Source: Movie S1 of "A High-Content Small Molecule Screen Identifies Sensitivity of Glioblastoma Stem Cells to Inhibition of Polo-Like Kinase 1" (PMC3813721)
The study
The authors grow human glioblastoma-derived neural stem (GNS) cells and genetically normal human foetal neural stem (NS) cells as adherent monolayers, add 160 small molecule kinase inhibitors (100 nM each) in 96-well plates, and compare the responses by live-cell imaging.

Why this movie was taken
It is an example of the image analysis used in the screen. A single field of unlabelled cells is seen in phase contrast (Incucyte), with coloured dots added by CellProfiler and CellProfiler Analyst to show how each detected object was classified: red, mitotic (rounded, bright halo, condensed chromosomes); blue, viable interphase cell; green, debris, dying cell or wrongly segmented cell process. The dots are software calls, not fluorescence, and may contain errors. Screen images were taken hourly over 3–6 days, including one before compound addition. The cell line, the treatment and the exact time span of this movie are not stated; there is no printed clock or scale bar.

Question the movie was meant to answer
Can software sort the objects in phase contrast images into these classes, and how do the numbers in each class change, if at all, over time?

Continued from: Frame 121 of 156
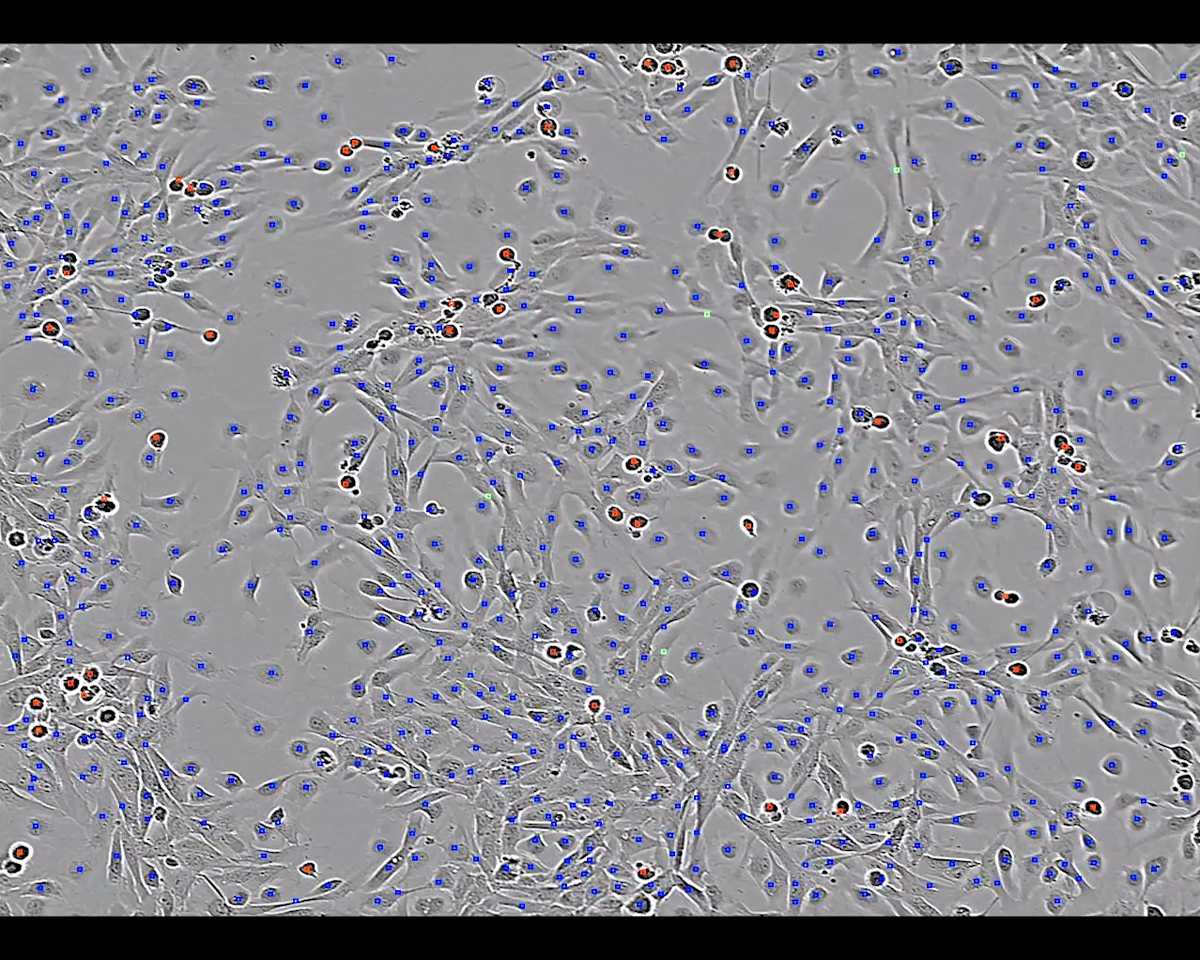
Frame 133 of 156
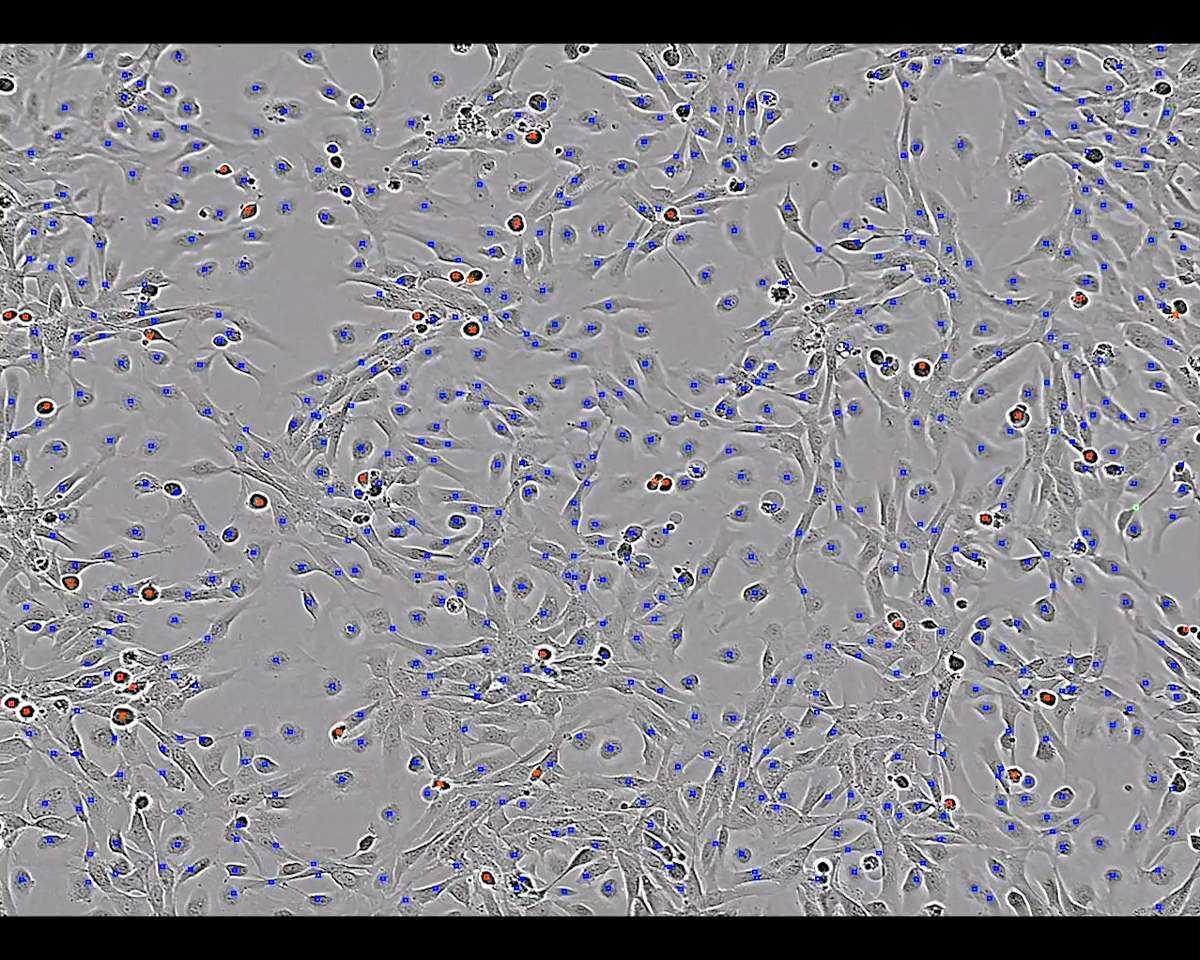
Loss from the rounded state now slightly outpaces entry, and death supplies a visible share of it. Mitotic calls fall from about 50 to about 40. On the upper edge of the right clearing, a cell stays compact in three pictures, about two hours if hourly, then becomes a bleb cluster without daughters. This fits caspase activation in or just after mitosis, and a fragment still carries the mitotic call. Higher on the right-hand stream, another cell rounds up by frame 124 and stays compact to the end, so entry and holding continue. At the top of that stream, a round pair ends as granular debris.

The two small bodies in the clearing never flatten and give way to ragged scraps, favouring apoptotic fragments over daughters.

Other cells probably re-adhere. The tight cluster at the clearing's lower edge opens into separate, partly elongated cells. The remaining isolated cell right of the central cluster stays round until frame 127 and is gone by frame 130 without blebs, which favours re-spreading. The oval cell now at that site was probably already flat beside it, so the fate itself was not seen. Spread cells bridge the former clearing, so adhesion and motility persist.

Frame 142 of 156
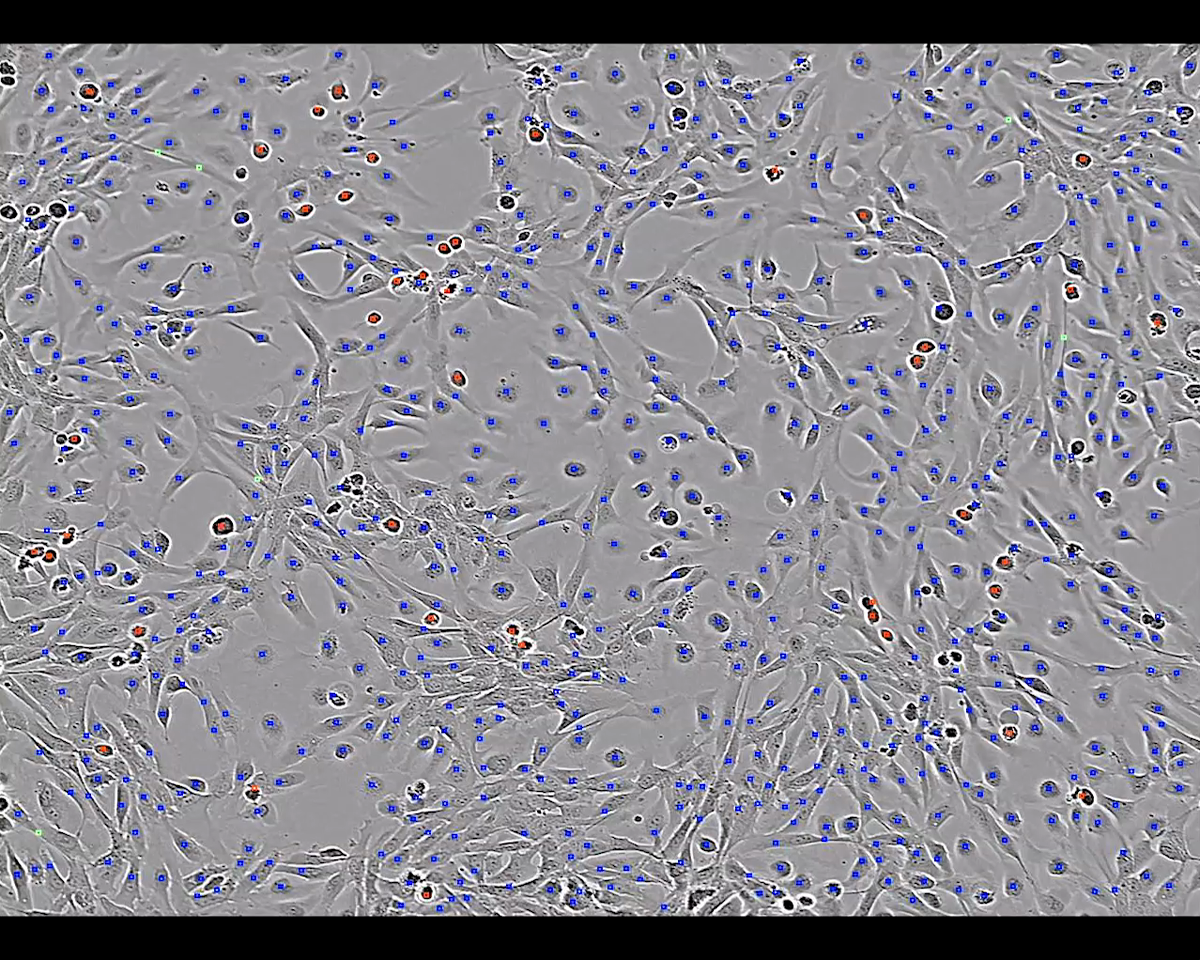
Entry into the rounded state is again roughly matching loss. Mitotic calls dip from about 40 to about 30 by frame 139, then recover to the low 40s. Much of the rebound is in the upper left, where several compact cells newly carry the call. Some are probably fresh entries, though at least one was already round.

Death still drains the pool. In the lower-left cluster, five mitotic-called cells become ragged by frame 136 and largely blebs by frame 139, leaving small bodies without obvious daughters. This favours apoptosis, probably as survival proteins run down during prolonged mitosis.

Other cells remain held. Three near the right-hand stream probably stay compact throughout, about three hours if pictures are hourly. The one higher on this stream has now been round in seven successive pictures, about six hours, which fits persistent cyclin B better than ordinary mitosis does. Its call changes from mitotic to viable while it stays round. Above the lower-left cluster, a round cell keeps its halo until frame 139, then probably starts flattening, suggesting exit.

Spread cells still form aligned streams, so adhesion persists.

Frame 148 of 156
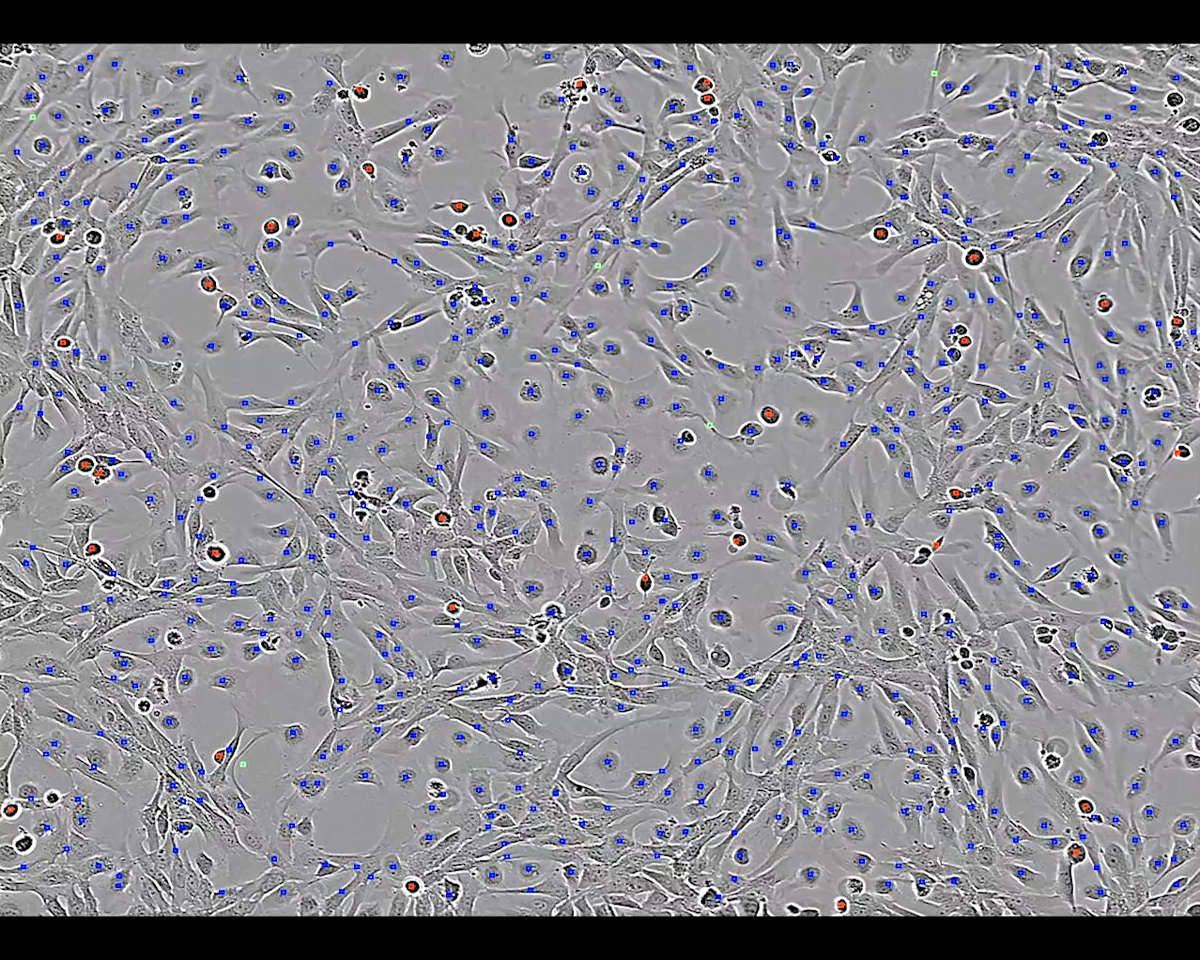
Cells still reach the end of the rounded state at different times, with a few new entries, so the rounded pool is steady or shrinking slightly: mitotic calls ease from the low 40s to about 35, barely beyond counting error.

Holding continues. The large round cell at the edge of the left clearing, three in the upper-left stream and one on the upper right stream probably stay compact throughout. If pictures are hourly that is only two hours, but the upper-right cell has been round since frame 124, about eight hours, fitting persistent cyclin B, though weak re-attachment would look similar. It is called viable at frame 142 and mitotic from frame 145, without changing shape.

Death removes others. In the upper centre, a ragged group with several mitotic calls becomes a bleb cluster called viable, without visible daughters; a left-edge group does the same. Part of the fall in calls is therefore death, not recovery.

Entry also continues: beside the upper-left clearing, a tapered cell with a long process thickens and then probably rounds up, as in mitotic retraction, although contraction before death is possible. Spread cells keep rearranging their aligned streams, so adhesion and motility persist.

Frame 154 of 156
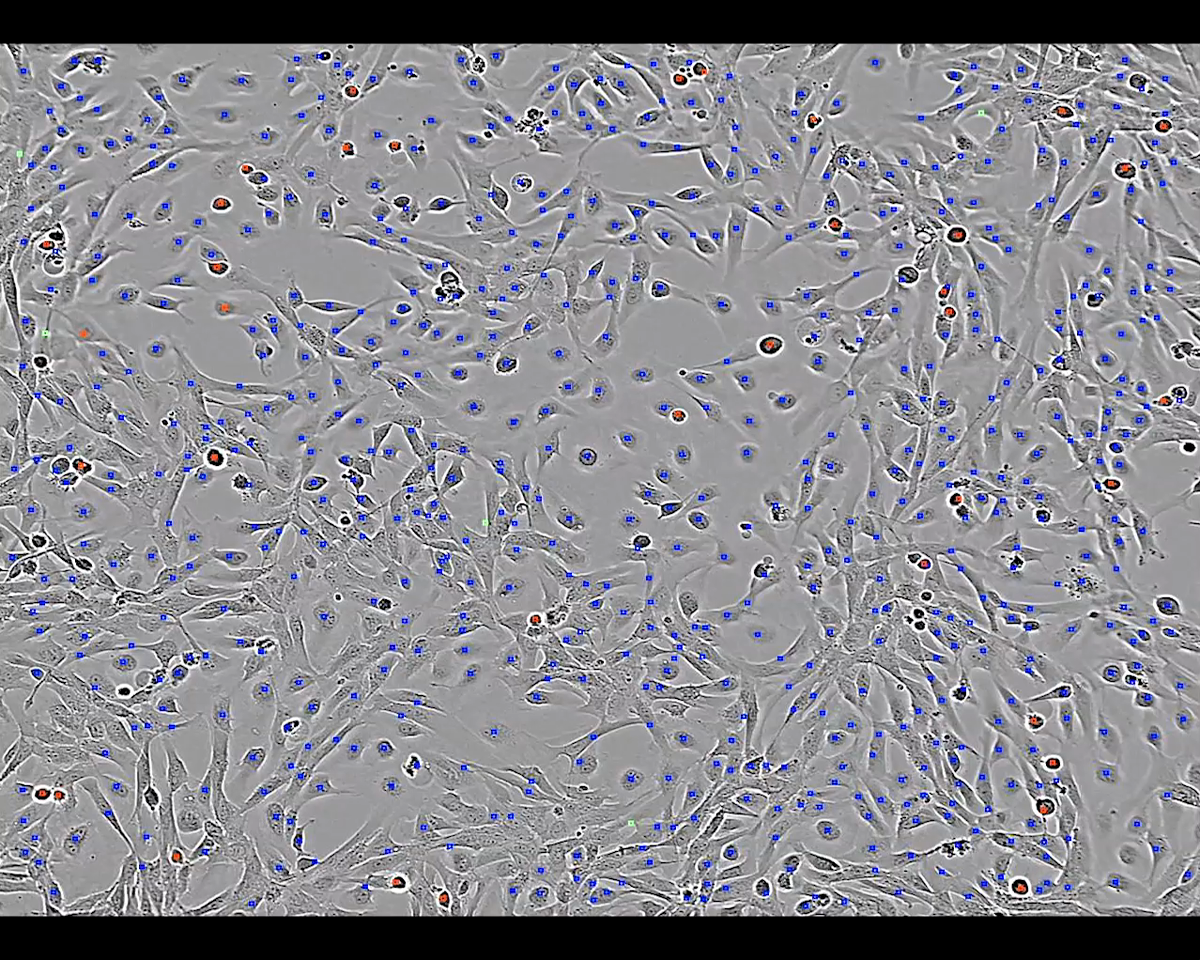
The rounded pool is now roughly steady, with holding, death and some entry continuing. Mitotic calls stay between 35 and 40, and dead material supplies part of this. A ragged body in the central clearing gains the call without recovering, and bleb clusters in the upper centre and left of centre gain calls by frame 151, then lose them. Two calls now appear to fall on flat cells.

The cell on the upper-right stream stays compact, now in eleven successive pictures, about ten hours if pictures are hourly, fitting persistent cyclin B. A large round cell is also still present at the left clearing but at the opposite edge, so it is either the earlier one, drifting as a weakly anchored cell might, or another.

Below it, ragged cells become a row of blebs without obvious daughters, favouring apoptosis. In the central clearing, a thick oval cell with a trailing process may be retracting to enter mitosis, though incomplete re-spreading would look similar.

Most cells remain spread in aligned streams, and viable calls now stand near 700 against about 520 at the start. Mitotic calls stay well above the initial five, so the population has grown but not returned to its starting balance.

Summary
Neural stem cells spread and migrate in interphase, round up for mitosis, then normally divide and re-adhere. This population began mostly spread, with five mitotic calls. Rounded cells then accumulated: 18 calls at frame 16, about 50 by frame 43 and about 80 by frame 58. The count stayed at 75–85 until about frame 85, fell to about 55 by frame 97, varied around that level to frame 118, and was 28–43 from frame 136 on. Each picture is held for three frames, so the movie has 52 time points; if hourly it covers about two days, less than the stated 3–6, so the true spacing may be longer. On an hourly scale many cells were round for one to three hours and a few for roughly 7–13, fitting a spindle checkpoint that keeps cyclin B from being destroyed. Arrest was not proven, because weak re-attachment looks similar. Others blebbed and probably died by apoptosis, while some visibly divided and flattened (frames 64–70). The mitotic count therefore reflected entry, holding, release and death together. Spread cells stayed motile and formed dense, aligned streams, so toxicity was not general. In the study's vehicle and J101 movies, rounded cells show no such surge with vehicle but accumulate with J101 in both lines; the rise here resembles the latter, but the treatment remains unknown.

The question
Partly. The software separates compact, rounded cells from spread ones well enough to reveal a large change: mitotic calls rise from 5 to about 80 (frames 1–58), then fall to about 37 (frame 154), or roughly 1%, 14% and 5% of mitotic plus viable calls. Viable calls hold near 515, dip to about 475–500 as cells round up (frames 43–58), then grow to about 700. Debris calls stay few, between 1 and 13 with no firm trend, and mostly mark thin processes. Dying cells are sorted poorly: blebs are often called viable or mitotic (frames 64, 76, 148), and intact rounded cells switch between mitotic and viable calls without changing shape (frames 100, 142–148). The mitotic trend is credible, but its exact size is not, and death cannot be counted this way.

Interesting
1. Neighbouring rounded cells meet different fates (frames 76, 121): one blebs while another persists, and others divide (frames 64–70). Slippage and death compete within each cell in other lines (PMC3006339). Divergence is fairly certain; the mechanism is a guess. Track cells every few minutes with cyclin B and caspase reporters, then test MCL1 loss.

2. Rounding builds gradually, then partly subsides while spread cells persist. Asynchronous cells may reach a block one by one, then escape as inhibitor is lost, cells adapt or crowding slows entry. The trend is clear; its cause is not, and field shifts add uncertainty. Compare vehicle and re-dosed wells, measuring EdU uptake, phospho-histone H3 and DNA content, which would also reveal polyploid survivors.

3. Mitotic plus viable calls barely change while rounded cells first accumulate (about 525 to 540, frames 1–49), then rise by about 30% to 700 by frame 82. A delayed wave of cells may finally divide, so the block would be a slowing rather than a stop; migration into the field and blebs called viable could add to it. Confidence is moderate. Follow single cells with a histone reporter to count daughters per round cell, and exclude fragments with a caspase dye.

